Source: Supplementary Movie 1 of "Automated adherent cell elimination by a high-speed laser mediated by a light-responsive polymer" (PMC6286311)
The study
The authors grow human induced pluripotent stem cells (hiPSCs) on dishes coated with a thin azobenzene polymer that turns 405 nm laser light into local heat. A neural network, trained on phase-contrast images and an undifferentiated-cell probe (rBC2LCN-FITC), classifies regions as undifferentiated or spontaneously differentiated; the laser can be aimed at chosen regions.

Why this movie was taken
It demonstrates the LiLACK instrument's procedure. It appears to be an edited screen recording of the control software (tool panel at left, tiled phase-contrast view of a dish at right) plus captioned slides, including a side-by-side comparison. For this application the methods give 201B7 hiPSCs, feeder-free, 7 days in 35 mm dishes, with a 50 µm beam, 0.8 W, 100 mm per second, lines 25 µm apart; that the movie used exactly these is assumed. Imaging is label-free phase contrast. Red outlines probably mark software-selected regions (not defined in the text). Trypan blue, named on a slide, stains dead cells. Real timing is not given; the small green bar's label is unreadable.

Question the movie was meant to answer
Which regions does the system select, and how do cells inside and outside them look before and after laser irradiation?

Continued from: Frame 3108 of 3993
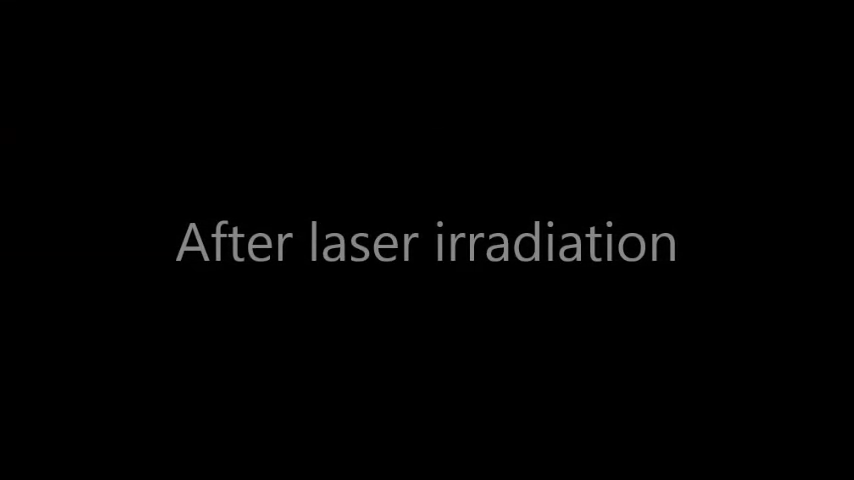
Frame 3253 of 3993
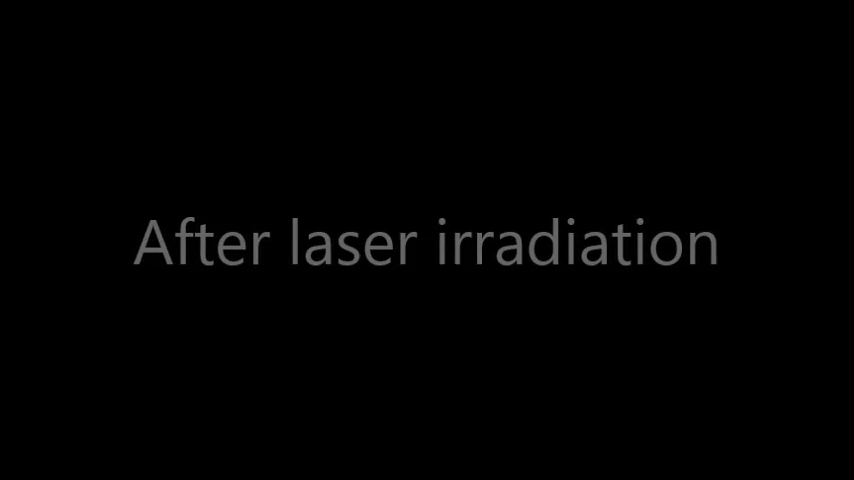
The cells stay out of view for this whole interval: the "After laser irradiation" title finishes brightening, holds and begins to fade. It therefore adds nothing about whether targeted cells died, bordering iPSCs survived or any patch has begun to be recolonised, and the time since exposure is still unknown.

One further caution applies when the cells return. In other work, azobenzene polymers switch between trans and cis forms under light and can deform or flow, so the irradiated film itself might carry faint tracks in phase contrast. Such a track would show where the beam passed, not that the cells above it died. Evidence of killing would have to come from the cells: lost or collapsed bodies, coarse or pale cytoplasm, or trypan blue entering through ruptured membranes.

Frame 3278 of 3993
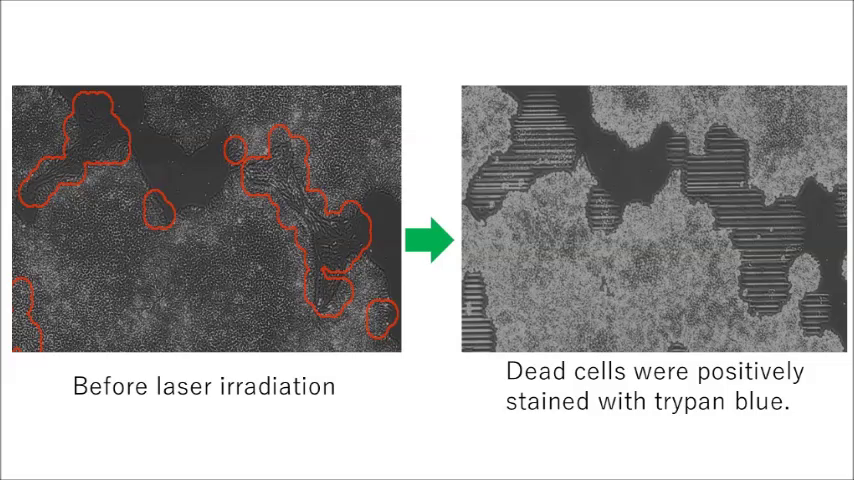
The selected cells have been destroyed or stripped of their normal structure, and the effect stops close to the region borders. Before irradiation, the largest outlined region holds elongated, aligned cells with sparse texture, unlike the tightly packed iPSC colonies around it. This fits spontaneous differentiation and supports the earlier guess that selected darker areas hold spread cells, while the unselected gaps really do look empty. Afterward, parallel laser tracks replace those cells. Along parts of the borders the clearing reaches about one track spacing beyond the outline, so a cell or two of spill-over is possible, but adjoining colonies remain as sheets, even the small island in the notch of the large region.

The caption reports trypan blue in dead cells, meaning ruptured membranes, but the stain cannot be distinguished here. The stripes could be heat-coagulated remains, deformed polymer or both. Spared colonies look brighter and coarser, as much so more than 0.2 mm from a patch as beside it, which argues against spreading heat; changed imaging or a culture-wide stress response fits better, and survival is not proven. A small forked crack, a few cells long, has opened inside the large spared sheet, away from any track. The gaps keep nearly the same shape, suggesting little migration or regrowth between images.

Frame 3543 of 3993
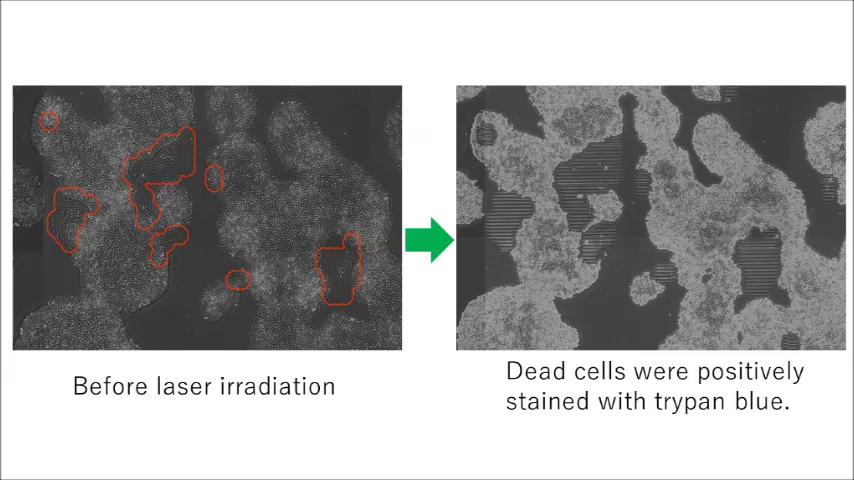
The second field repeats the result: the selected cells have lost their structure, while the iPSC colonies beside them largely remain as attached sheets. It is another field, not a later stage. Most patches held flatter, low-contrast cells at colony margins or between lobes, consistent with differentiation. One small circle instead lies inside a dense lobe, so it may be early differentiation or misclassified iPSCs.

That circle is now a striped hole with a thin rim of cells left on its outer side, about one and a half track spacings wide. If tracks are 25–30 µm apart, the rim is some 35–45 µm, or two to four cells, and it kept its attachment right up to the hole, supporting a short heat range. Beside the patches in general, cells are lost no further out than at untouched colony edges. The island beside the L-shaped patch also remains, tethered by a narrow strand.

The spared sheets are not wholly intact: a double hole, several cells across, has opened in one colony away from any track, where cells covered the dish before. Cells there may have been loosely attached and detached, or died for reasons unrelated to the beam. Striped patches without outlines near the edges probably lie beyond the narrower "before" view. Bright specks among the tracks could be debris or survivors; trypan blue cannot be distinguished here, so membrane rupture and neighbour viability remain untested.

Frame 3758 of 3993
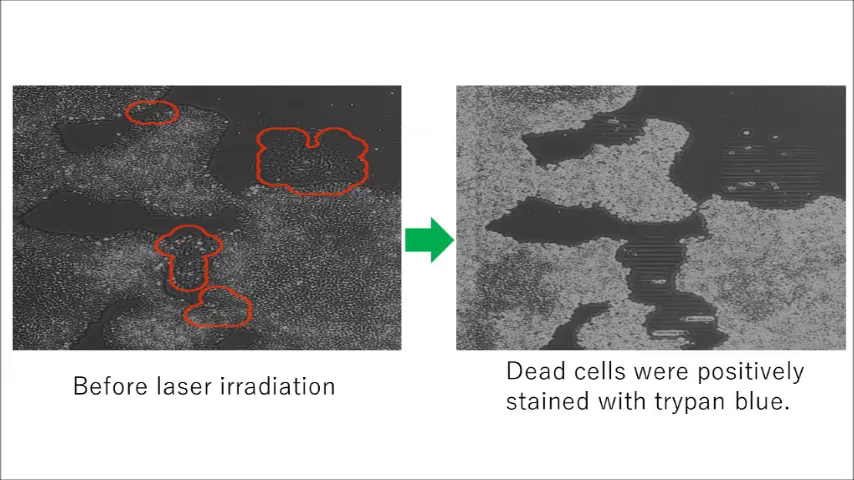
The third field shows the same selective loss, and here it cuts a colony sheet in two. Before irradiation, the mushroom-shaped and lower patches held cells linking iPSC sheets on either side, including bright, rounded cells that were probably loosening or dying. Now a striped channel separates the sheets. Cutting a tissue coupled by E-cadherin should release tension, yet the new margins stay close to the outlines, suggesting little recoil or regrowth before imaging. The two images are slightly offset, so small retractions could be missed.

The cloud-shaped patch, a loose island of cells within a gap, leaves only faint tracks and a few bright bodies. Several of those in the patches are elongated along the scan lines. Earlier I allowed that such specks might be survivors, but this alignment favours coagulated remains or blistered polymer.

Dark flecks dot the spared sheets without clustering at the cuts, so they look more like widened cell gaps or imaging contrast than spreading heat death. Trypan blue uptake cannot be distinguished here.

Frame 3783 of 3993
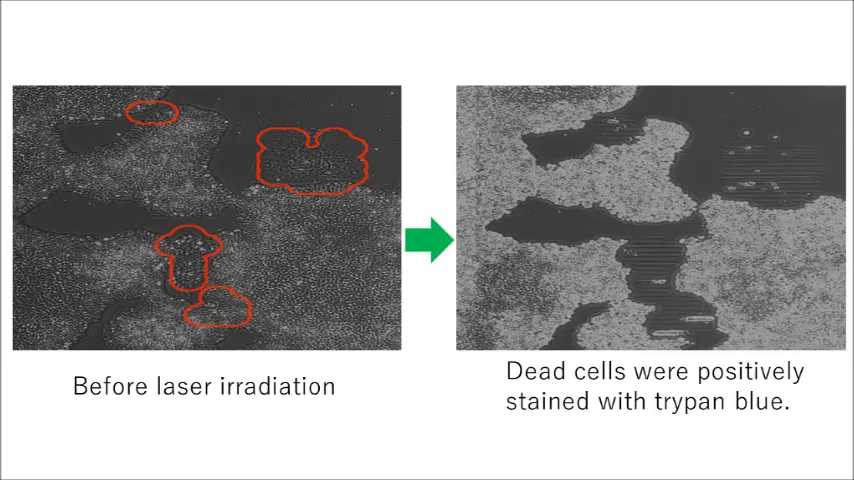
The cells themselves do not change. The cleared channel, the bright bodies along the scan lines and the bordering iPSC sheets all stay in place while a very faint tinted band appears across the middle of the "after" view. The band crosses spared colonies and laser tracks alike, and a band like it lay at the same height over the first field, where the colonies and tracks were arranged differently. It therefore follows the video encoding rather than the culture, and is not dye uptake.

Membrane rupture thus remains reported only by the caption. Trypan blue is excluded by intact membranes and binds protein inside ruptured cells, so in a grey image stained remains should look darker. The bodies left on the tracks are instead bright, so refraction by coagulated or blistered material dominates what is seen, and any dye they hold is hidden. Bare tracks would hold little protein to stain, so lack of dye there would not mean survival. A colour image of this field, with stained remains inside the tracks and clear cells beyond them, would be needed to show how far lethal heat spread.

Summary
Human iPSCs grow as compact, adherent colonies on a polymer that converts 405 nm light into local heat, so the cells on scanned lines should die while neighbours survive. Real times are unknown.

Titles before the narrated part say the software recognises iPSC colonies and "unnecessary differentiated cells" and that the laser will remove the latter. In frames 1688–1983 the culture holds irregular iPSC islands with hundreds of selected patches, typically about 0.2 mm across, scattered among them; the islands do not change, probably because the display is a stored scan. The patches are filled for scanning by about frame 1737. The counter reaches 1% by frame 2283 and then 4%. Violet streaks in the dish, in about ten short bursts from about frame 2724 to 3046, are the only direct sign of irradiation.

After the title (frames 3083–3253), three before/after fields (3278, 3543, 3758–3783) show selected cells replaced by striped tracks with a few bright remnants. Adjoining colonies remain as attached sheets. This fits a short heat range and strong local injury, probably by protein denaturation and membrane rupture, although neither process is seen directly.

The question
The movie answers this partly. Frames 3278, 3543 and 3758–3783 show that the system mostly selects flatter, loosely packed or elongated cells at colony margins, between lobes or in gaps, consistent with differentiation. At least one selected circle lies inside a dense colony. After irradiation, selected cells have lost their structure and laser tracks fill the patches. Clearing ends within about one or two track spacings of the outlines, roughly 30–60 µm if the tracks are 30 µm apart, and cells just outside still form attached sheets.

Cell identity is not confirmed, because no rBC2LCN-FITC signal is shown. The caption says dead cells took up trypan blue, but the after images stay essentially grey to the end and the stain cannot be distinguished, so neither death inside nor survival outside is independently shown. It is also not stated that the three fields come from the dish in the screen recording.

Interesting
Differentiated-looking cells favour colony edges and junctions between lobes (3278, 3543). Other work points both ways: migration at a freed hiPSC colony edge promoted differentiation (PMC10064534), whereas on feeder cells OCT3/4-negative cells with reduced E-cadherin lay in colony centres (PMC5428320). Local density and contact may therefore matter more than position, or the classifier may simply favour edges. I am moderately sure of the pattern but not its cause. Staining for OCT4 and lineage markers against distance from the edge would test it.

Spared colonies look brighter and coarser afterward, equally so beside the tracks and hundreds of micrometres away, and dark flecks are no denser at the cuts than at natural edges (3278, 3543, 3758). That argues against heat spreading from the patches and favours changed imaging or a culture-wide response, for example to about 29 °C and low CO2. Small new holes inside spared sheets (3278, 3543) also lie away from tracks and could be local detachment. Confidence is moderate that these are not heat spread, low for the cause. A mock-scanned dish imaged the same way, with HSP70, cleaved caspase-3 and later OCT4 staining, would separate these.

A sheet cut in two shows little recoil or closure (3758–3783). The colony may carry low tension, coagulated remains may hold the margins, or imaging may have followed quickly. Confidence is moderate for the position, low for the cause. Timed imaging from the cut onward, with and without a myosin inhibitor, would help.

